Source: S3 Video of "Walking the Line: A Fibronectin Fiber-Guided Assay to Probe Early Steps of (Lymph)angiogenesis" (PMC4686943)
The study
The authors built an in vitro assay for the early steps of blood and lymphatic vessel sprouting. Microcarrier beads covered with a confluent layer of endothelial cells are placed on single, manually pulled fibronectin fibers lying on a transparent silicone sheet (by default blocked with BSA), and the cells are filmed over time, with or without the growth factors VEGF-A and VEGF-C.

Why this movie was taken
It is one of the example movies of blood vascular cells, human umbilical vein endothelial cells (HUVEC), made to compare with lymphatic endothelial cells. Single panel, phase contrast, no fluorescent label; cells and fiber are unlabelled. A HUVEC-coated bead was incubated with the fiber for about 6 h before imaging. Whether growth factor was added here is not stated. The printed timer (hours:minutes) runs from 00:00 to 18:00 over 73 frames, so about 15 min per frame if evenly spaced, although the methods say one image every 10 min. Scale bar 50 µm.

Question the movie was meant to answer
Do cells leave the bead during filming, and if so when, where, how many, and how do they move relative to the fiber, the bead and one another?

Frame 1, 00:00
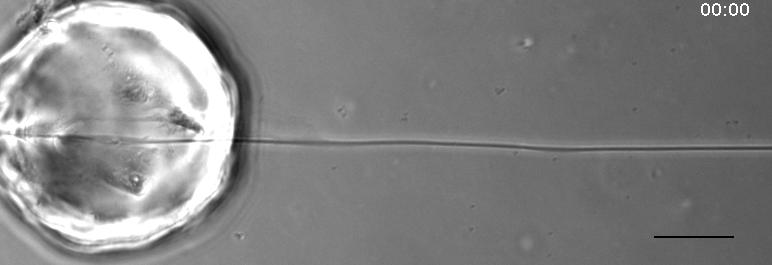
Endothelial cells, here from the human umbilical vein, normally line vessels as a quiet monolayer held together by VE-cadherin junctions and anchored to matrix through integrins. In sprouting, a leading cell loosens its hold on the sheet, extends protrusions along matrix and pulls forward, while followers either stay joined to it or separate. The assay reduces this to a choice between two surfaces: the HUVEC layer covers a microcarrier roughly 150 µm across, and the only adhesive path off it should be one fibronectin fiber, which endothelial cells in general grip through α5β1 and αv integrins. The surrounding silicone, if blocked with BSA as is the default, offers little foothold, so a departing cell should be guided in one dimension. The movie tests whether cells leave, and whether they go singly or as a connected chain.

At this point, about 6 h after the bead met the fiber, no cell body has left, but the first departure has probably begun. A very faint, thin lamella already lies along and to one side of the fiber, ending roughly 60 µm past the bead, where the fiber's outline steps back to its bare profile. Beyond that tip the fiber runs bare for about 270 µm. The HUVEC appear as a thin, slightly uneven rim on the bead, probably flattened and spread, and the bead's bright phase halo hides where the lamella joins the layer.

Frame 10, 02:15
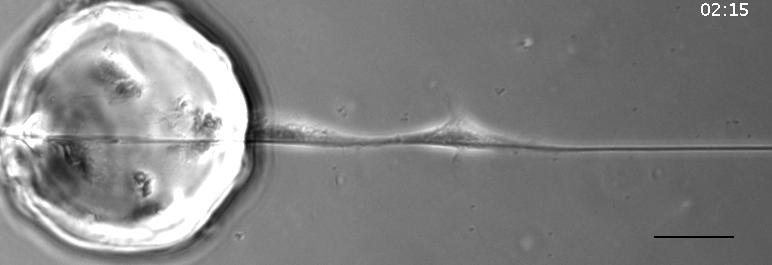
Two endothelial cells have come off the bead onto the fiber. The first led with a protrusion: the faint lamella already out at the start crept forward to roughly 70 µm past the bead by 00:30, and only then, between 00:45 and 01:00, did its thicker body emerge. Such a lamella is typically driven by Rac- and Arp2/3-dependent actin assembly, with new integrin contacts on fibronectin giving myosin something to pull against. Once clear of the bead the cell averaged 80 to 90 µm/h, peaking near 110 µm/h between 01:30 and 02:15, a pace similar to the lone HUVEC in the study's companion single-cell movie. Its body now sits about 130 µm out.

A second cell became distinct by 02:00 and follows, its body still beside the bead. Thin cytoplasm runs along the fiber between the two, but phase contrast cannot tell a junction from tails that merely meet or overlap.

Guidance is looser than I first suggested: the leader spread to one side of the fiber and still extends a spike sideways, so the silicone may allow some weak contact.

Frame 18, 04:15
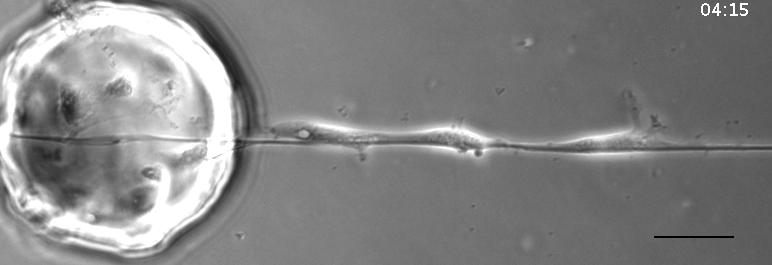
A third endothelial cell has now come off the bead, so departures are becoming a file of single bodies along the fiber. It carries a bright, vacuole-like inclusion, seen beside the bead at 03:00; by 03:30 its body is distinct from the second cell's, and by 04:15 its rear tapers clear of the bead.

The leader first slowed to about 30 µm/h until 03:15, then sped up to nearly 70 µm/h, covering roughly 95 µm overall. It throws short-lived protrusions to either side, the latest reaching about 35 µm off the fiber near its front, yet its body stays on the fiber. Probably the flanking silicone permits actin-driven probing but too little integrin adhesion for myosin to pull the cell sideways.

The second cell closed on the slow leader by 03:30, then the gap reopened. That accordion-like spacing suggests each cell pulls itself along, though thin cytoplasm could still link them; whether VE-cadherin junctions persist is unresolved.

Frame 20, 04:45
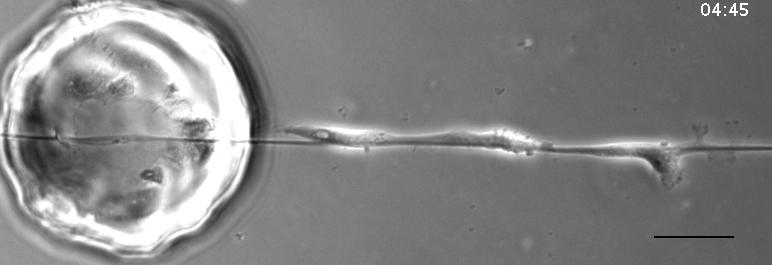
The leader has now swung much of its front bulk to the other side of the fiber, while the second cell catches up. At 04:30 the leader still held two thin spikes on its original side. By 04:45 those were gone, and a thick, dark lobe reached about 25 µm out opposite them, so my claim that its body stays on the fiber was too strong. Probably a broad protrusion found enough grip on the silicone for cytoplasm to flow in, while integrins hold the rest on fibronectin. Small protrusions just ahead show that the forward path is still being probed.

The second cell's body advanced about 30 µm, mostly after 04:30. The third, judged by its inclusion, moved only about 10 µm, but its tapered tail lies clear of the bead with bare fiber behind it, so it has probably released its rear adhesions.

No fourth cell has left, though dark, ruffled cell material has gathered on the bead near the fiber's exit: possible recruits, or cells shifted as the bead moved slightly toward the file.

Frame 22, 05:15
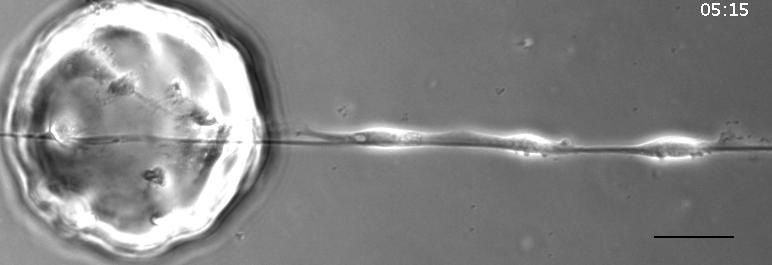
The leader abandons its sideways excursion and returns to the fibronectin, netting less than 10 µm of forward travel. By 05:00 its side lobe had widened into a thin sheet with a ruffled edge, about 35 µm off the fiber, and the body had followed. By 05:15 both were gone and the cell was a short, phase-bright spindle on the fiber, with new small protrusions ahead. Probably its contacts on the silicone failed under actomyosin tension while integrins held on fibronectin, so the side grip I inferred was weak or brief.

The followers press on. The third cell's inclusion moved roughly 25 µm, mostly after 05:00, against about 12 µm for the second cell's body, so they draw closer. The third cell's tail tip lagged and stretched, partly splayed off the fiber, so its rear was less released than I claimed.

No fourth cell has left; the dark material near the fiber's exit keeps rearranging on the bead.

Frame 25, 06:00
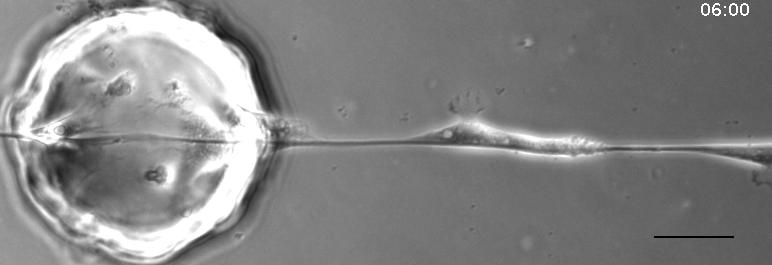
A fourth endothelial cell is now probably starting to leave: by 05:45 a faint ruffle lay beside the fiber just off the bead, and by 06:00 it had become a dense, granular protrusion about 30 µm long. Its body has not yet emerged, repeating the leader's order of protrusion first, body later. This supports the ruffled material as recruits, although which of those cells is departing is unclear.

The third cell let go at its rear by 05:30, its tail drawing in about 30 µm, and its inclusion then travelled about 55 µm overall. It has caught the slower second cell (about 35 µm), and their bodies now form one continuous outline. That could be a new junction or simple overlap. Bare fiber behind the pair separates them from the fourth cell, so it follows without visible attachment.

The leader flared to one side, narrowed again by 05:45, then swung to the other while heading out of view at roughly 80 µm/h. The stretch between it and the pair has lengthened, arguing against a tightly coupled chain.

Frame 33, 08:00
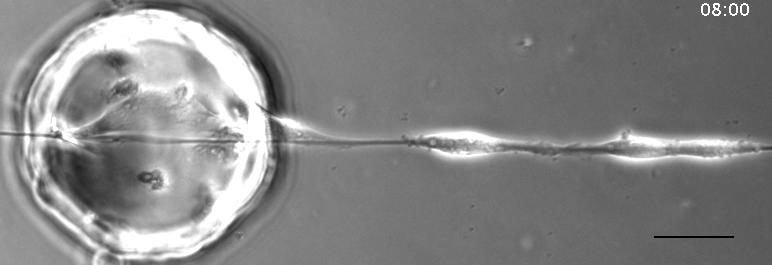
The fourth endothelial cell has left and caught up with the others, and a fifth is probably starting out. The fourth's body emerged by 06:15 and its tail was clear of the bead by 07:45. From 06:45 it travelled at about 80 µm/h, faster than the pair ahead (about 55 µm/h). It departed unattached, yet its front neared the pair's rear by 07:15, drew apart by 07:45, and by 08:00 cytoplasm spans the gap again. That suggests repeated contact rather than a fixed link.

Cells two and three stayed together. The third pulled out a branched side arm, over 50 µm long by 07:45, and lost it within 15 minutes. Its concave edges suggest actomyosin tension that finally broke weak contacts on the silicone. The leader did not simply exit: from 06:30 to 07:00 it ruffled from the end facing its followers and slid back by roughly 15 µm, a brief reversal of polarity, before leaving view after 07:15.

From 07:45 a taut spindle joins the bead's flank to the fiber. On the bead, a ruffled edge swept across by 07:45, so the remaining layer is still rearranging, perhaps filling vacated space.

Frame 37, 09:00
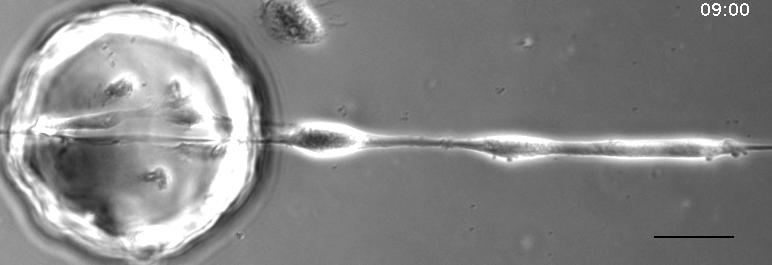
The fifth endothelial cell leaves the bead while the cells ahead bunch up and reverse. The taut spindle on the bead's flank was its protrusion: a granular body pushed out behind it by 08:30, and by 09:00 had contracted into a compact spindle, its center nearly 50 µm out, with a thin tail still trailing toward the bead. At that moment the bead shifted roughly 8 µm away, perhaps recoiling as rear adhesions released, though a disturbance is possible.

The fourth cell gained about 30 µm by 08:45, then stalled against the pair. The pair's front retreated roughly 40 µm by 08:45, exposing bare fiber, before re-extending. Contact inhibition or pulling through a link could explain this; movement outward is therefore not strictly one-way. Cytoplasm now appears to span the gaps between cells, but junctions remain unproven.

A spiky, granular cell appears off the fiber beside the bead only at 09:00. So sudden an arrival suggests drift or detachment rather than crawling; its origin is unknown.

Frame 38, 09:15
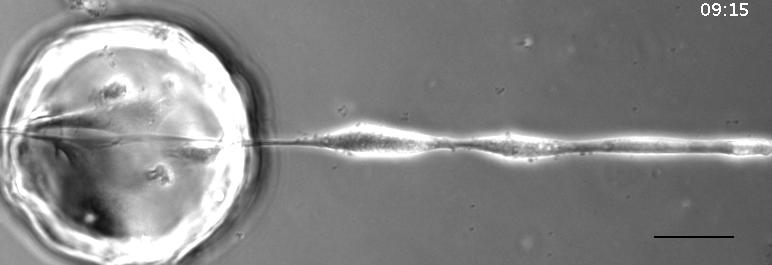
The fifth endothelial cell has now released from the bead and is running to catch the file. Its center advanced about 30 µm in 15 minutes, roughly 120 µm/h, at least matching the leader's best earlier stretch. Its compact spindle relaxed into a longer one, and bare fiber lies behind its tapered tail. Probably rear integrin contacts gave way and the stretched cell sprang forward onto its front adhesions, so part of this is recoil rather than steady crawling.

The fourth cell barely moved, so the fifth closed in until only a thin neck separates them. The pair ahead re-extended its front out of view, over 20 µm farther, and narrowed behind it, so its reversal was temporary.

The bead shifted again, by about 10 µm and mostly across the fiber. This weakens simple recoil along the fiber as the cause and leaves rolling or disturbance possible. The spiky cell has vanished from its spot, supporting weak attachment. Dark patches on the bead rearranged, but no sixth cell has emerged.

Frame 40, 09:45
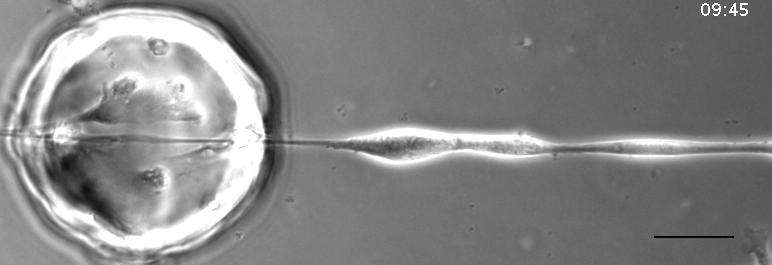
The fifth endothelial cell catches the fourth and slows, as an advancing cell might when it meets another on a one-lane track. Its center moved about 19 µm by 09:30, when its rear drew in and the cell shortened into a blunt, rough-edged, granular body. It then gained only about 5 µm while relaxing into a smooth spindle. Actomyosin contraction and contact inhibition are likely contributors.

The fourth cell does not get pushed along: its body stays put, its cytoplasm first spreads back toward the fifth, and its thick front then withdraws about 10 µm, leaving only a thin strand to the pair. Cells four and five now share a continuous outline, though a junction remains unproven.

The bead moved about 11 µm back toward the file. Cells on it may be pulling against the fiber, but bare fiber still separates it from the fifth cell. Beside the fiber's exit, dark material has thinned into a hooked process, and a sheet extends along the other side. Both suggest continued probing, yet no sixth cell has emerged.

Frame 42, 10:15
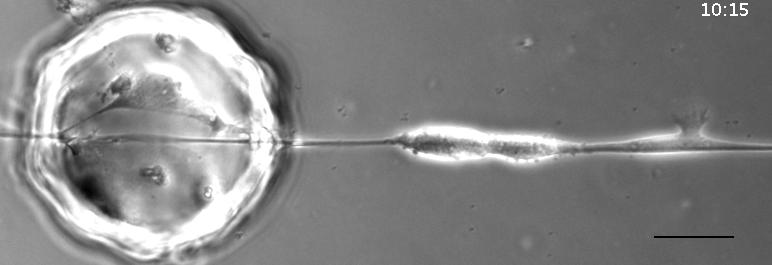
The fifth endothelial cell pulls in its rear and packs up behind the fourth. Its rear advanced roughly 35 µm but its center only about 25 µm, so it shortened and grew thicker and phase-bright. Two round blebs bulged from its flank at 10:00 and were gone by 10:15, consistent with high actomyosin pressure briefly pushing membrane off the cortex. The fourth cell held nearly still until 10:00, then moved about 10 µm and became brighter and more compact. The fifth may be nudging it, but a shared contractile response or its own crawling fits as well; a notch still marks their boundary.

The pair ahead, now smooth and narrow, put out a spiky side protrusion by 10:00, about 20 µm off the fiber with concave flanks by 10:15, another probe of the silicone.

The bead moved roughly another 7 µm toward the file across bare fiber, so cells still on it are the likelier pullers. The hooked process vanished by 10:00, and the sheet across the fiber now has a taut, arched edge reaching toward the exit. No sixth cell has emerged.

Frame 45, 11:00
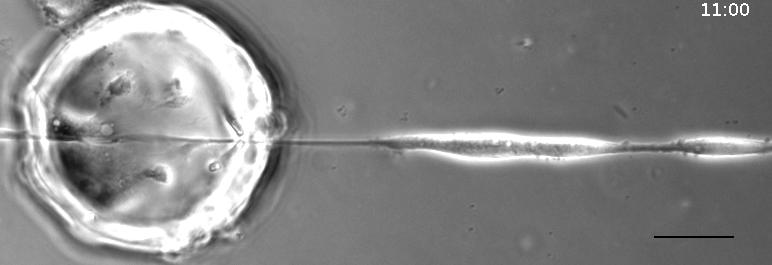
The last two endothelial cells on the fiber, the fourth and fifth, shift from compact and bulging to one smooth spindle. The notch between them faded after 10:30. Their shared rear advanced by 10:45, then by 11:00 reached back roughly 25 to 30 µm along bare fiber while the front held. That fits relaxation and re-spreading after contraction, perhaps with bidirectional probing. The smooth outline tightens their association but still cannot prove a junction.

The pair ahead stretched its side arm to about 30 µm and thinned it to a forked stalk by 10:45. By 11:00 the arm was gone and the cells formed a slim spindle, another failed hold on the silicone.

At the bead's exit, a granular process reached onto the fiber at 10:30 and was gone by 10:45, so a sixth departure probably aborted. The arched sheet broke up by 10:30. Rounded, translucent bulges at the bead edge may be blebs or a rounding cell. A round, bright body beside the fiber, seen only at 10:30, probably drifted through.

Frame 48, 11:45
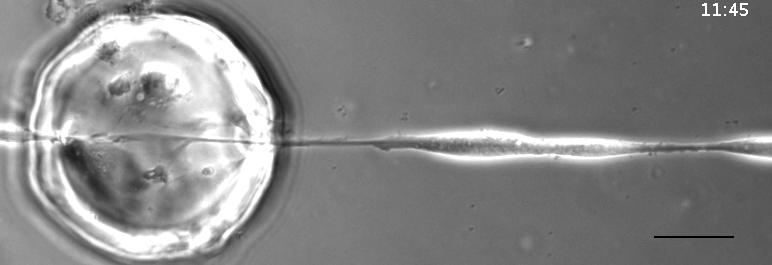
The remaining endothelial layer reshuffles on the bead instead of sending out a sixth cell at the exit. A vacuole-bearing cell, beside the fiber near the bead's opposite side, migrates away from it: its vacuole travels about 25 to 30 µm, mostly by 11:30, while nearby surface marks stay nearly in place, so this is crawling rather than bead rotation. Its straight, taut trailing edge stays anchored by the fiber until 11:30 and is gone by 11:45, suggesting actomyosin tension followed by rear release. The translucent bulges at the exit also disappear, favoring transient blebs or a retracted protrusion.

On the fiber, the pair ahead advances roughly 30 µm, leaving a longer thin strand behind. The fourth and fifth cells hold nearly still, extending their front only about 10 to 15 µm, and a shoulder reappears between their bodies, so they remain distinct within one outline. Phase-bright material thickens along the fiber on the bead's far side, possibly a departure in the opposite direction, though no cell body is clear.

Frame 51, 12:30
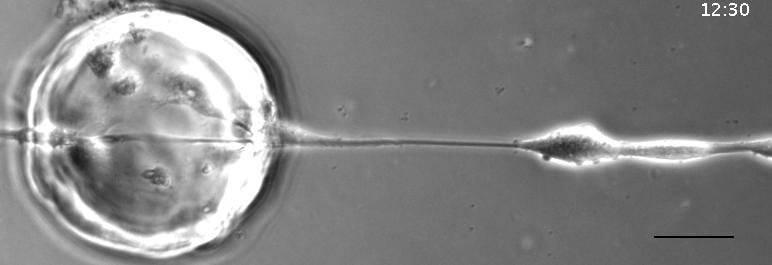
The stalled rear pair breaks into a run, and a sixth endothelial cell probably begins to leave. The fifth cell's center advanced roughly 60 µm, mostly after 12:00. Its rear travelled about 90 µm, leaving bare fiber, so the smooth spindle shortened into a bulging, rough-edged, granular body. Rear integrin release followed by actomyosin contraction would explain this. The fourth cell moved outward too, by nearly 50 µm, and stayed slender. Pushing from behind is possible, but its own crawling or a pull from ahead fits equally well.

At the exit, a faint wisp at 12:00 had become a dense, tapered protrusion about 30 µm long by 12:30, while a granular body on the bead moved to the rim behind it. This repeats the earlier protrusion-first departures, though the body has not emerged. The vacuole-bearing cell kept crawling, its vacuole moving about 30 µm toward the exit side past nearly fixed surface marks, so it may be a later recruit. On the bead's far side, a compact body seen on the fiber at 12:00 and 12:15 was gone by 12:30, with granular material now at the rim, suggesting retreat rather than departure.

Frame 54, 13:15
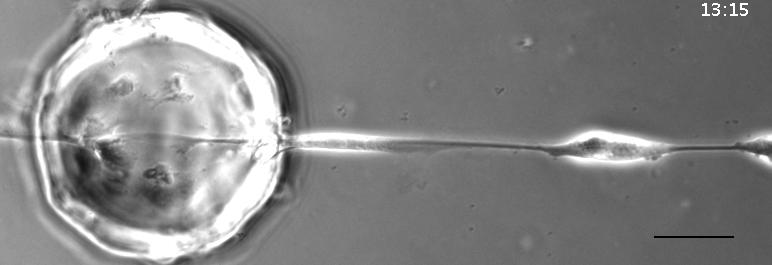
The sixth endothelial cell commits to the fiber, confirming the suspected departure. Its granular body began to emerge by 12:45 behind a thin lamella already about 80 µm from the bead, was a compact spindle by 13:00, and then stretched smoothly outward. The lamella advanced to roughly 100 µm, spreading to one side of the fiber, while the rear still reaches the bead. Taut lines converging on the exit from 13:00 suggest tension on the remaining sheet, perhaps through rear adhesions or a neighbor.

Ahead, the fourth and fifth cells uncouple. The fourth probably jumped nearly 40 µm by 12:45, while the fifth's center advanced only about 25 µm in the whole interval; the neck between them is now a strand about 40 µm long. Separation by unequal speed argues against the fifth pushing the fourth.

On the bead, a ring-like inclusion shifted about 12 µm toward the exit by 12:45, then was lost from view. The vacuole-bearing cell can no longer be followed, so whether it was the recruit remains unknown.

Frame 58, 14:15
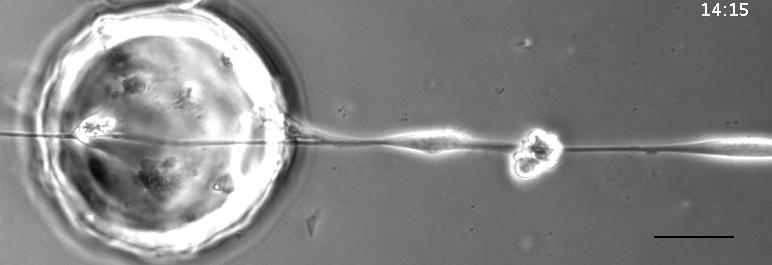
The fifth endothelial cell rounds up and loses ground, so the gap to the cell ahead widens. It bulged and carried a small bleb by 13:30, was a spindle with clustered blebs by 13:45, and after 14:00 collapsed into a phase-bright, knobbly mass about 35 to 40 µm nearer the bead. Probably its front adhesions failed and actomyosin drew it to its rear; a pull from behind is also possible, since thin cytoplasm already bridged it and the sixth cell from 13:30. Early apoptosis would fit such persistent blebbing, but violent contraction or division is not excluded, and attached debris could explain the early clusters. The fourth cell's rear now lies somewhat closer to the bead, perhaps re-spreading.

The sixth cell advanced about 45 to 50 µm, mostly after 13:45, and a dark strand still joins its front to the rounded cell. The splayed material at the exit could be its tail or a seventh cell's protrusion.

On the far side, a granular body moved inward along the fiber, about 50 µm from 13:30, ending within the bead's outline. It is probably a returning cell, so the earlier "retreat" may have been an outward excursion.

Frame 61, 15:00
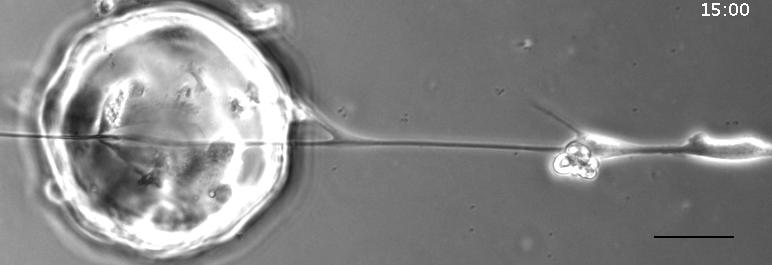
The sixth endothelial cell overtakes the rounded fifth, so a stalled cell does not block the fiber. By 14:30 the sixth had spread a granular sheet about 25 µm to one side. By 14:45 it had condensed against the fifth, and by 15:00 its body was probably the spindle beyond it, with a straight retraction tail trailing off the fiber. It covered roughly 100 µm, faster than most earlier runs, perhaps partly elastic recoil after its side contacts failed.

The fifth stays a cluster of sharply outlined blebs and is displaced about 25 µm outward, now hanging off the fiber. Failure to re-spread favors a dying cell, pushed or carried by the sixth. The fourth cell draws in its rear and becomes compact.

The material at the exit stayed when the sixth left, so it probably belongs to a seventh cell. Since 14:45 it has been a taut web about 30 µm long. On the far side, the granular body pivots off the fiber and elongates roughly 20 µm onto the bead, supporting a return to the layer.

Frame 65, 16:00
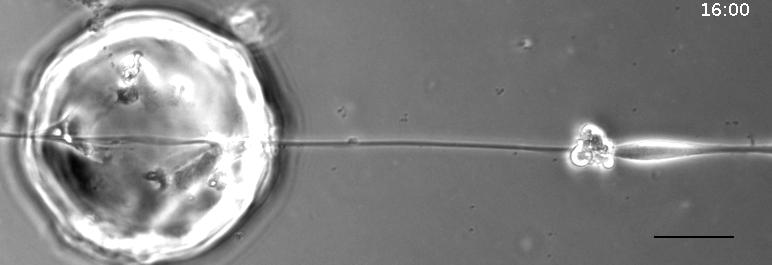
The seventh endothelial cell loses its foothold before its body leaves the bead. Its web stayed taut until 15:45, thinning into strands, and was gone by 16:00, with only a speck left on the fiber. The bead simultaneously shifted about 8 to 10 µm away, which fits release of a loaded tether, although bead movement could itself have torn it. Cell material forming taut lines gathers at the far rim around the fiber and may have pulled that way.

The bead layer keeps rearranging: granular inclusions crept roughly 20 µm toward the exit, while the returned far-side cell probably crawled about 25 µm away from the fiber.

The sixth cell smoothed into a spindle and lost its side tail by 15:15. It and the blebbed fifth slid slightly inward by 15:30, then about 20 to 25 µm outward. Moving in step, without re-spreading, supports the fifth being passive cargo, probably dying. The fourth cell has left view.

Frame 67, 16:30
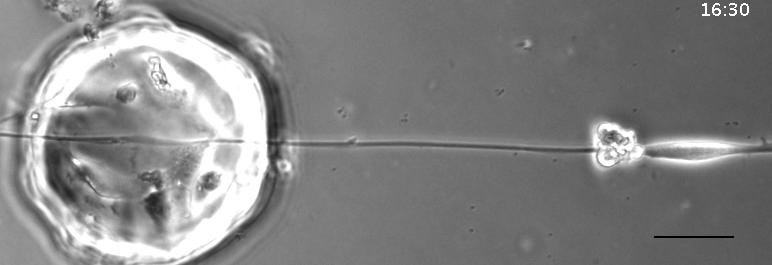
The remaining endothelial layer shifts its activity to the bead's far side, where a cell is probably setting out in the opposite direction. The cell material gathered there carried its bright inclusion to the rim by 16:15 and just past it by 16:30, roughly 20 µm overall, leaving a straight, taut strand that runs from the bead outward, beside the fiber. It could be a stretched rear or side attachment under actomyosin load, but no body is visible, and earlier excursions here reversed.

On the exit side, the taut band converging on the fiber relaxed into a stippled, spread sheet by 16:30, as if its anchorage had let go. Small rounded bulges appeared at the rim by 16:15, one persisting beside the fiber; these are more likely blebs than an eighth departure. A bright inclusion crept about 17 µm past nearly fixed marks.

The sixth cell advanced roughly 25 µm. The fifth kept pace until 16:15, then stalled, joined by a drawn-out knob, so the coupling I inferred is loose.

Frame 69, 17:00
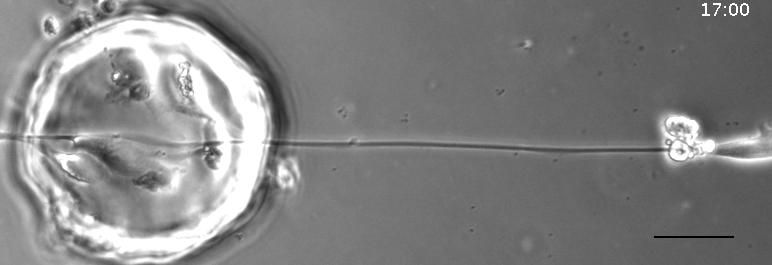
The sixth endothelial cell breaks into another run and hauls the blebbed fifth with it. The sixth's rear tip moved about 8 µm by 16:45, then roughly 37 µm by 17:00, as its broadened body began leaving view. The fifth followed by about 11 and 32 µm, still joined by the knob, so this connection bears load better than "loose" implied. Its clustered blebs persist as two lobes without re-spreading, further favoring a dying cell towed by adhesion or a shared strand.

The predicted opposite departure failed: the taut far-side strand vanished by 16:45, and a bright inclusion, probably the same one, appeared about 45 µm back on the bead. Outer adhesions probably gave way under actomyosin tension, allowing recoil. A stretched band remains attached to the fiber within the bead, so neighboring material is still under load.

By 17:00 one granular inclusion on the bead has moved roughly 15 µm toward the fiber near the exit, while the rounded bulges at the rim enlarged. No eighth cell has emerged.

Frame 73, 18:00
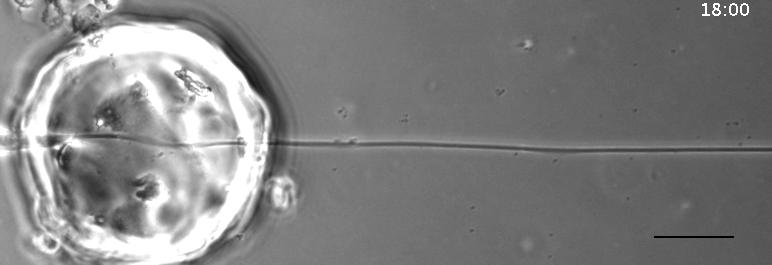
The sixth endothelial cell completes the last visible departure and tows the blebbed fifth out of view, leaving the fiber bare beyond the bead apart from small specks. By 17:15 the fifth's lobes had swung off the fiber, yet the lower one still moved about 25 µm, then 16 µm by 17:30. The lobes drew apart but kept travelling without re-spreading, so passive, probably dying cargo fits better than crawling.

On the bead, a granular inclusion reached the fiber's exit by 17:15, but no eighth departure followed. Another, bright-speckled, shifted roughly 40 µm toward the far exit by 17:45 and was back about 20 µm at 18:00, perhaps another tension-driven recoil. At 18:00 phase-bright material lies on the fiber just beyond that rim, a possible opposite departure that the movie ends too early to settle.

Overall, six cells left on this side, all by 14:15, mostly protrusion first and in a loose file. Contacts formed and broke repeatedly, so spacing was not fixed. That alone does not exclude collective migration, and phase contrast cannot reveal junctions.

